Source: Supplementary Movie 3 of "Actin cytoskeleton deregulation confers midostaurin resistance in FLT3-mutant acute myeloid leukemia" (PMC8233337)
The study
The authors work with human acute myeloid leukemia cell lines carrying the FLT3-ITD mutation. They compare parental cells, sensitive to the FLT3 inhibitor midostaurin (MID-Sens), with sublines grown in rising doses of the drug until resistant (MID-Res). They examine RAC1, the actin cytoskeleton, cell mechanics and attachment to bone marrow stromal cells.

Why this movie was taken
It shows MV4-11 MID-Sens leukemia cells in co-culture with a layer of HS-5 human mesenchymal stromal cells while the plate is shaken. No drug is stated for this movie; companion movies show MID-Res cells without and with a RAC1 inhibitor. In the paper's adhesion assay, leukemia cells were put on the stromal layer for 24 h in serum-free conditions; the same is likely here but not stated. Single grayscale transmitted-light view, no fluorescent marker and no labels. 116 frames; frame interval, real duration and scale are not given.

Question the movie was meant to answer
How do the MID-Sens leukemia cells behave on the HS-5 layer when the plate is shaken?

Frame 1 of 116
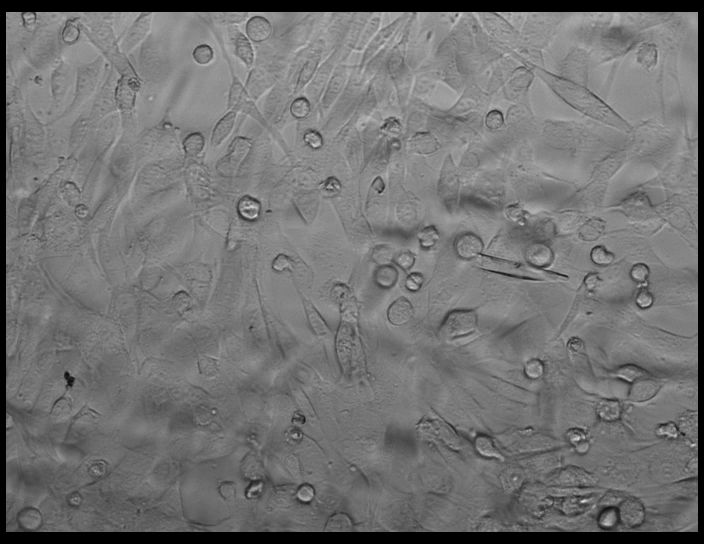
Two human cell types share this dish: HS-5 stromal cells, which grip the plastic and spread into a layer, and MV4-11 leukemia cells, which normally grow in suspension and settle on top. In marrow, stromal cells supply survival signals and adhesive ligands. In other work, leukemia cells hold on through integrins such as VLA-4 binding VCAM-1, while CXCL12 signalling and RAC1-driven actin assembly strengthen the contact. Shaking drags fluid across the layer, so it tests whether these drug-sensitive cells are truly bonded or merely resting under gravity.

The stroma is largely intact, with spindle-shaped and broadly spread cells overlapping across the field and a few gaps between them. Scattered over it, singly and in small groups, are compact round cells that are probably MV4-11. Most keep smooth outlines with no obvious spreading, suggesting limited contact area, although short protrusions or contacts beneath the cell would be hard to see in transmitted light. One pair is joined by a small bridging body, perhaps a late division or just two touching cells. Several others are granular or lumpy, possibly stressed or dying; some larger round cells could be rounded stroma. A single still cannot separate attached from loose cells; only their movement relative to the stroma will.

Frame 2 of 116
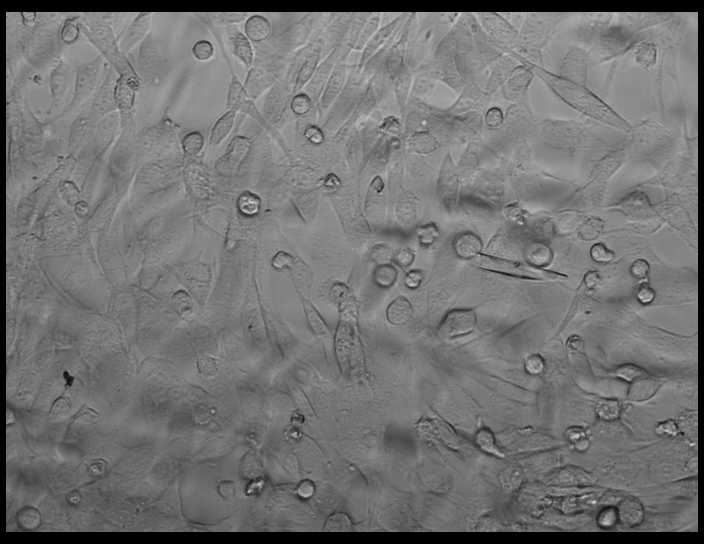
Some of the round cells have begun to yield to the moving fluid while the stroma stays in place. Allowing for a small drift of the whole field, several bright, smooth leukemia-like cells shift the same way by roughly a fifth of a cell diameter, including scattered single cells and the bridged pair, which stays joined. Small specks move in that same direction by about one diameter, and so, apparently, does a blurred bright body near the edge of the layer, by about three. They are probably suspended debris or a loose cell that marks the flow, so drag rather than crawling moves the round cells, and these follow only a small part of the fluid's travel. The bright cell near a small dark speck on the layer moves relative to it, and its interior pattern changes, as if the cell tilted or rolled slightly.

Other round cells, notably several larger ones, barely move against the layer, which fits the idea that some are rounded stroma or firmly held cells. None has clearly left. Small displacement could mean rocking on a flexible, perhaps small, adhesive contact, or slower flow close to the layer; whether the cells return will decide if they are rolling free.

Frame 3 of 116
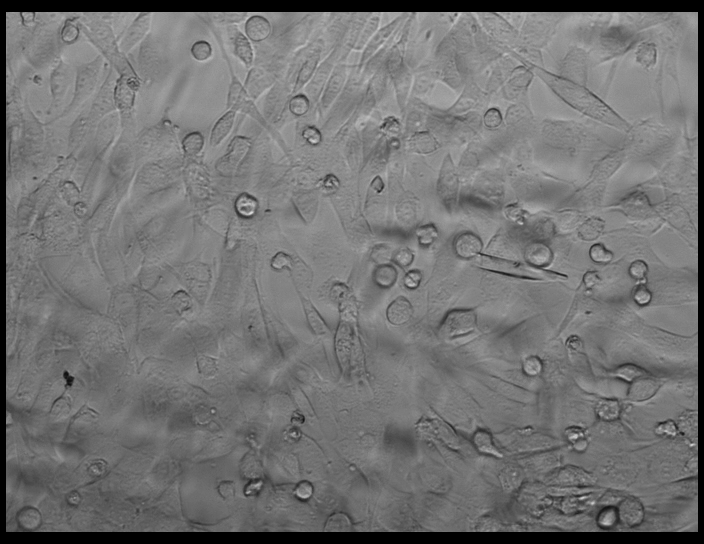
The fluid is again displacing the round, leukemia-like cells while the HS-5 layer stays put, and the amount of give differs from cell to cell. Separate single cells and both members of the bridged pair shift together in one direction, mostly by a tenth to a sixth of a cell diameter. A small suspended speck goes the same way and several times farther, which again favours drag over crawling. The bright cell beside the dark speck on the layer moves farther from it, and its interior pattern changes again, consistent with tilting or slight rolling over a small contact.

A teardrop-shaped cell in the lower part of the layer gives a partial hint of anchoring: its rounded body shifts with the others, and the tip of its tail follows, only a little less far. In the previous shift the tip had moved less than half as far as the body, so the tail may restrain the cell while bending itself, but it is not a fixed point. Its identity is uncertain; it could be a leukemia cell on a tether or a partly rounded stromal cell. The larger round cells still hardly move. No cell has clearly detached, so the displaced cells could be held by compliant contacts or only resting loosely.

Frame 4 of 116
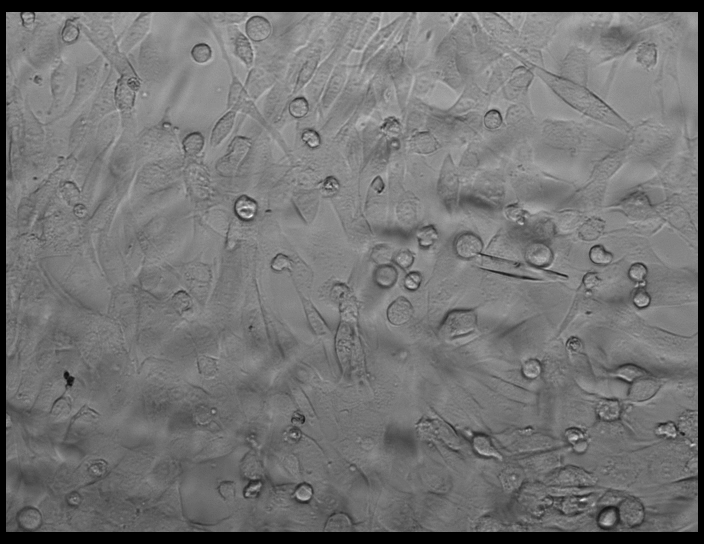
The smaller round cells, probably MV4-11, give way to the fluid again without leaving, while the stroma holds its place. Scattered single cells and the bridged pair move a tenth to a sixth of a cell diameter in a shared direction, and the pair stays joined. The bright cell beside the dark speck now shifts along the speck's flank rather than farther away, and its interior pattern changes once more. It probably tilts or rolls on its underside as the drag direction changes, although one step does not show it returning to a resting position.

The central cluster gives a useful local comparison: two small cells shift slightly while the larger round cell touching them stays still. Neighbours this close should feel similar flow, so they probably differ in how they are held, although height above the layer also affects drag. Repeated small shifts suggest restraint, but weak adhesion and simple settling under gravity both remain possible.

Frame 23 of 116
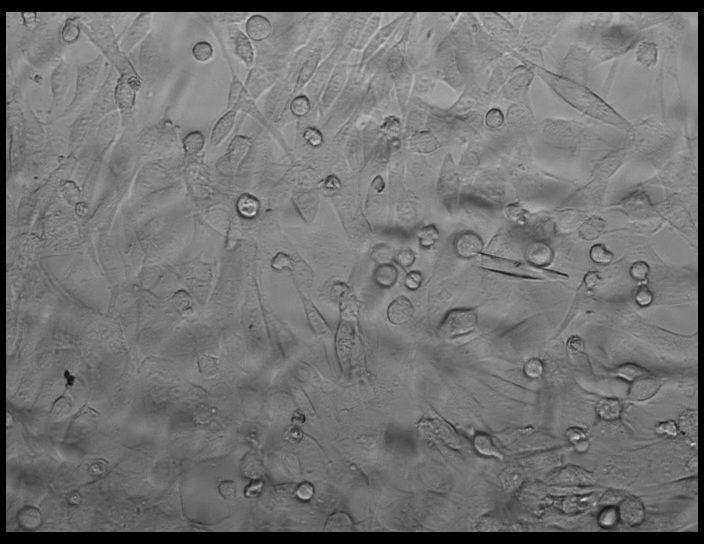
The probable MV4-11 cells stay with the same patches of stroma through repeated shaking, which comes round roughly every third frame: after about six cycles, every clearly visible round cell is still beside the same neighbours, and the HS-5 layer is unchanged. The smaller cells that gave way earlier lie about a tenth of a diameter or less from their former places, a difference no larger than their rocking. The bridged pair is still joined, the central cluster keeps its arrangement, and the teardrop-shaped cell keeps its tail.

The fluid itself also comes back. A blurred bright body near the edge of the layer, probably a loose cell or debris, swings by two to three cell diameters and keeps returning to the same area, although nothing appears to hold it. Return alone is therefore not evidence of adhesion, because the flow reverses almost completely. The more telling observation is that the round cells swing far less than this loose body. A compliant contact, probably integrin-based, would restrain them this way, but slower flow close to the layer would also reduce their swing, so the strength of adhesion remains unmeasured.

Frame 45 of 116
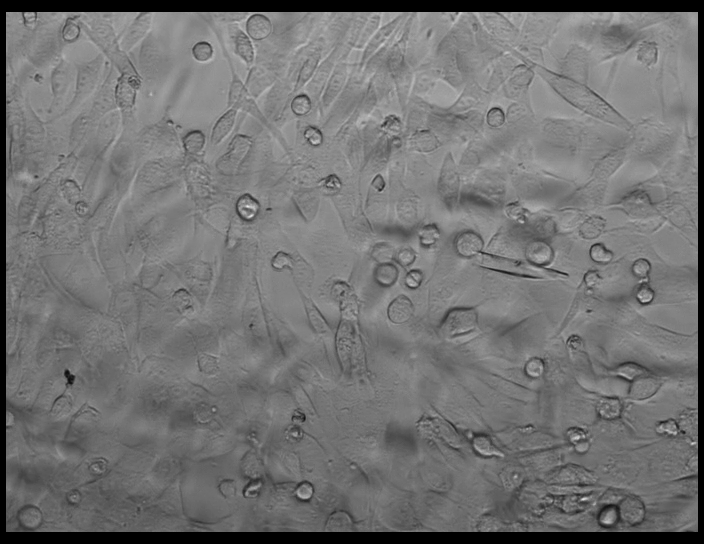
The probable MV4-11 cells remain in their places after roughly twice as much shaking, and the HS-5 layer beneath them is unchanged. Every clearly visible round cell remains with the same neighbours: the bridged pair is still joined, the central cluster keeps its arrangement and the teardrop-shaped cell keeps its tail. The pair and a few single cells sit slightly off their earlier positions, but by no more than their rocking.

The bright cell beside the speck looks more angular, with its interior rearranged. It also varies between moments of shaking and regains its earlier look in the next frame, so it is probably tilting on a small contact rather than spreading or blebbing.

This persistence adds little to the case for adhesion, because the loose blurred body near the edge of the layer has also kept swinging about the same area, as cyclic flow returns it each time. What separates the round cells from it is how little they move: a fraction of a diameter, while the loose body covers two to three. With no cell visibly released, these drug-sensitive cells withstand this shaking, but their steady give suggests at most a compliant hold. Integrin involvement remains a guess.

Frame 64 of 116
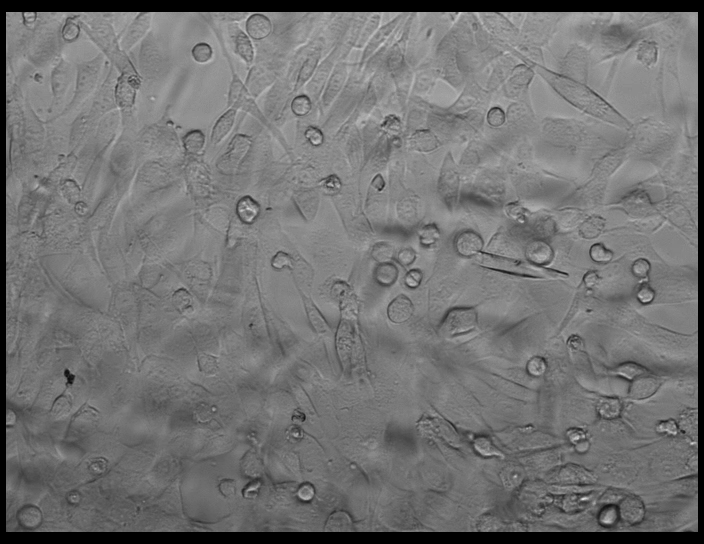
The probable MV4-11 cells keep their places on the HS-5 layer through another long run of shaking, and no clearly visible round cell has been lost or joined by a newcomer. The bridged pair is still joined, the central cluster keeps its arrangement and the stroma is unchanged. The bright cell sits slightly farther along the flank of the speck, but by no more than its rocking.

Within a single shake, this cell and a round neighbour lean the same way relative to the stroma, then swing back within the next frame or two. The large cell in the central cluster hardly moves. A swing that reverses with every shake, in step across separate cells, is driven by the fluid and not by crawling. The cells now swing somewhat more widely than at the start, and the whole field jerks more with each shake and briefly blurs, so the shaking has probably become stronger.

The return could come from recoil of a compliant anchor, probably bonds or membrane and cortical actin at a small contact, or simply from fluid flowing back, since the loose blurred body also returns after each excursion of about three diameters. Anchoring is favoured by the small size of the cells' swing, not by the return itself.

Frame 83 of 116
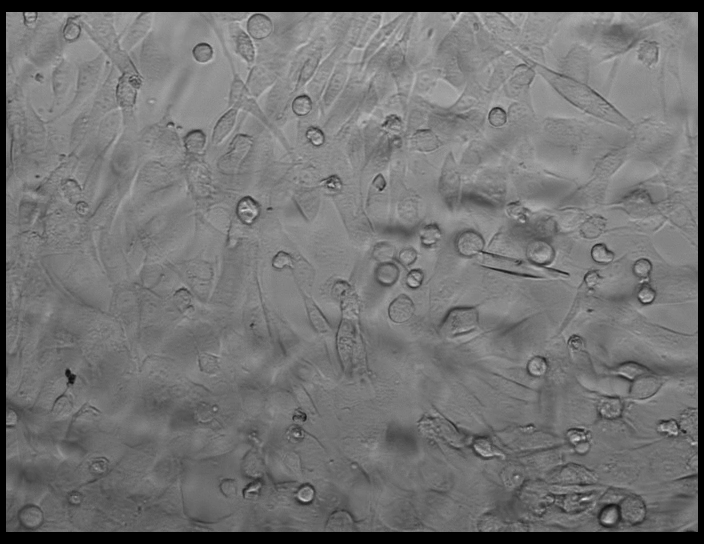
The probable MV4-11 cells remain on the HS-5 layer, and their swing rises and falls with the shaking. During a quieter spell just before this frame, when the whole field jerks less, separate single cells swing less as well, and the swing grows again as the shaking resumes. Such proportional give is what a passive, drag-driven cell on a soft contact should show. Every clearly visible round cell is still beside its former neighbours: the bridged pair is joined, the central cluster is intact and the teardrop-shaped cell keeps its tail. The bright cell's interior pattern still varies within a shake while it stays beside the speck, so it is probably tilting over a small contact.

The blurred, bright body near the edge of the layer shows how much farther the fluid travels. It shifts by half to one diameter between frames in the quiet spell and by about three in stronger shakes, fading in and out of view, yet it keeps to the same area while the stroma below stays put. It is probably a loose cell or debris above the focal plane. The flow is thus appreciable but reversing. Flow is slower close to the layer, so the round cells' smaller swing supports restraint without measuring its strength.

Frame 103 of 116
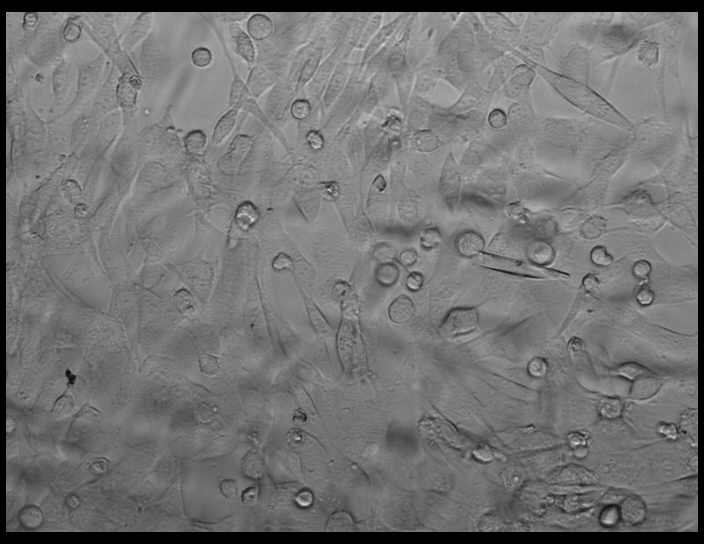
The probable MV4-11 cells stay with their original places through further shaking, but they swing more widely than the tenth to fifth of a diameter given in earlier notes. Within one shake the bright cell travels about half its diameter, passing to both sides of its usual position beside the speck, and the small cells of the central cluster move about a third of theirs. The large cluster cell and the HS-5 layer stay put, so the swing is not focus or stage drift. Many separate cells widen their swing together, just as the whole field is jerked harder, so stronger shaking explains this better than a sudden loosening of one cell's contact.

A granular cell near the bright one swings by nearly half a diameter, and the thin process on its side tilts and travels with the body. The process may be a tether, but no fixed end is visible, so it does not show what restrains the cell, which may be stressed or stromal. No visible round cell is lost and the pair remains joined. Staying attached to the same spot during wide swings fits small, flexible contacts; reversing flow also contributes to the return.

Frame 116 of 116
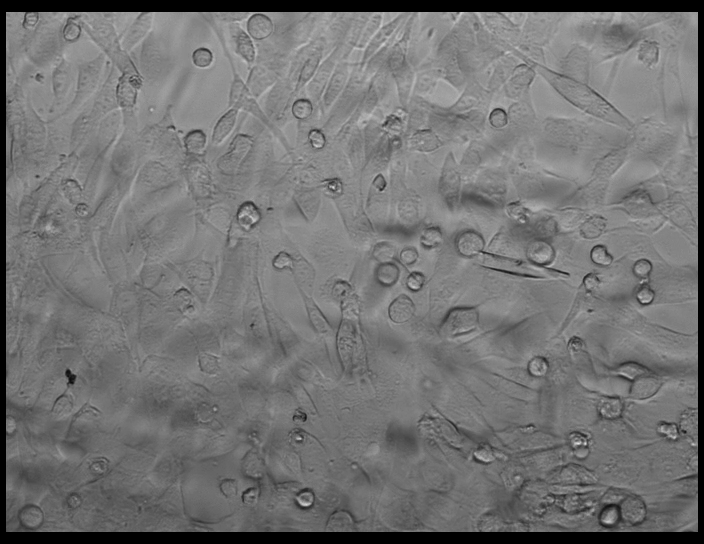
Through the last shakes, the probable MV4-11 cells stay on the HS-5 layer, and none of the clearly visible round cells is lost from its original company. The bright cell and nearby single cells swing up to about half a diameter while the stroma and large cluster cell stay put. Their paths are long, narrow loops turning in the same sense in separate cells, so the drag mostly reverses along one line and rotates only slightly. The bright cell's interior changes during the swing and then regains its earlier pattern, supporting tilting over rolling or remodelling. The middle of its swing now lies about a fifth of a diameter farther along the speck's flank than early in the movie, so its contact may have slid or stretched a little.

The loose blurred body is still swinging over the left part of the layer, by five to six cell diameters in these strong shakes. It too has not been carried away, which shows how completely the flow reverses. Together, this shows drug-sensitive cells that are very mobile but stay put, best explained by weak or flexible attachments, with cyclic flow helping them return. Whether resistant cells, through RAC1-driven actin, hold more firmly needs the companion movies; this one cannot show molecular cause or bond strength.

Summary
HS-5 stromal cells grip the dish and form a layer, and about twenty smaller round cells on top, probably MV4-11, are rocked by fluid drag without being carried away. No frame interval is given, so times are frame numbers; the shaking comes round roughly every third frame. In frames 1–4, scattered round cells shifted together by up to about a fifth of a diameter while the stroma stayed put, which indicates drag rather than crawling. Through frames 23, 45, 64 and 83 they kept the same neighbours, and the bridged pair stayed joined. The kymograph shows the bright cell oscillating about a place that shifts only by about a fifth of its diameter, with swings that widen through the movie, most sharply after about frame 97. By frames 103–116, some cells swung by about half a diameter, yet no clearly visible round cell was lost. A loose blurred body over the left part of the layer swung by about three diameters early and five to six late, and it too kept returning. Staying in place therefore does not prove adhesion, because the flow reverses. The round cells' much smaller swing, and tilting without net travel, best fit weak or flexible contacts. Integrin bonds such as VLA-4 to VCAM-1, which help retain AML cells in marrow [PMC3259714], are plausible holders, but nothing here identifies them.

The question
The MID-Sens cells rock and tilt with every shake on the HS-5 layer: they are mobile but not released. Frames 1–4 show the shared displacement, frames 23–83 the persistence of position, and frames 103–116 the widest swings, with the kymograph linking them. The movie answers the behavioural question clearly for the visible round cells, but the adhesive question only partly. Cell identity is unlabelled, shear is unknown, flow is slower close to the layer, and cells lost before frame 1 would be missed. The authors' legend reads the movie as showing weak adhesion, and the easy swinging agrees. In the companion movie of MID-Res cells nearly all round cells stay still, and with the RAC1 inhibitor a few swing, which points the same way. However, the whole field is jerked about six times less in the MID-Res movie and about half as much in the inhibitor movie, so the shaking is not matched and the difference cannot be credited to adhesion or RAC1 from the movies alone.

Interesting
First, the swing widens late in many cells at once, while the stroma stays nearly still. It follows the jerk of the whole field closely, shrinking in a quiet spell around frames 73–82 and growing after frame 97, so stronger shaking is the likely main cause. The bright cell's shifted midpoint leaves room for some sliding or stretching of its contact. Tracking many cells alongside suspended beads under constant, recorded shaking would separate these.

Second, neighbouring round cells differ in movement: the large cell in the central cluster and several other large round cells hardly move, while the small cells touching it swing. They could be rounded stroma or more firmly held leukemia cells. The difference is clear, but identity is uncertain. Labelling each cell type and measuring detachment under graded shear would test this.

Third, the teardrop-shaped cell's tail tip moves less than half as far as its body over the widest swings, suggesting a bending anchor, whereas a granular cell's side process simply swings with it. In other work, monocytic cells form long membrane tethers held by VLA-4 on VCAM-1 [PMC3656870], so a tether is possible here, but I am only moderately sure of the restraint and less of its nature. Membrane and actin imaging, with integrin blockade or actin disruption, could reveal what holds these cells.

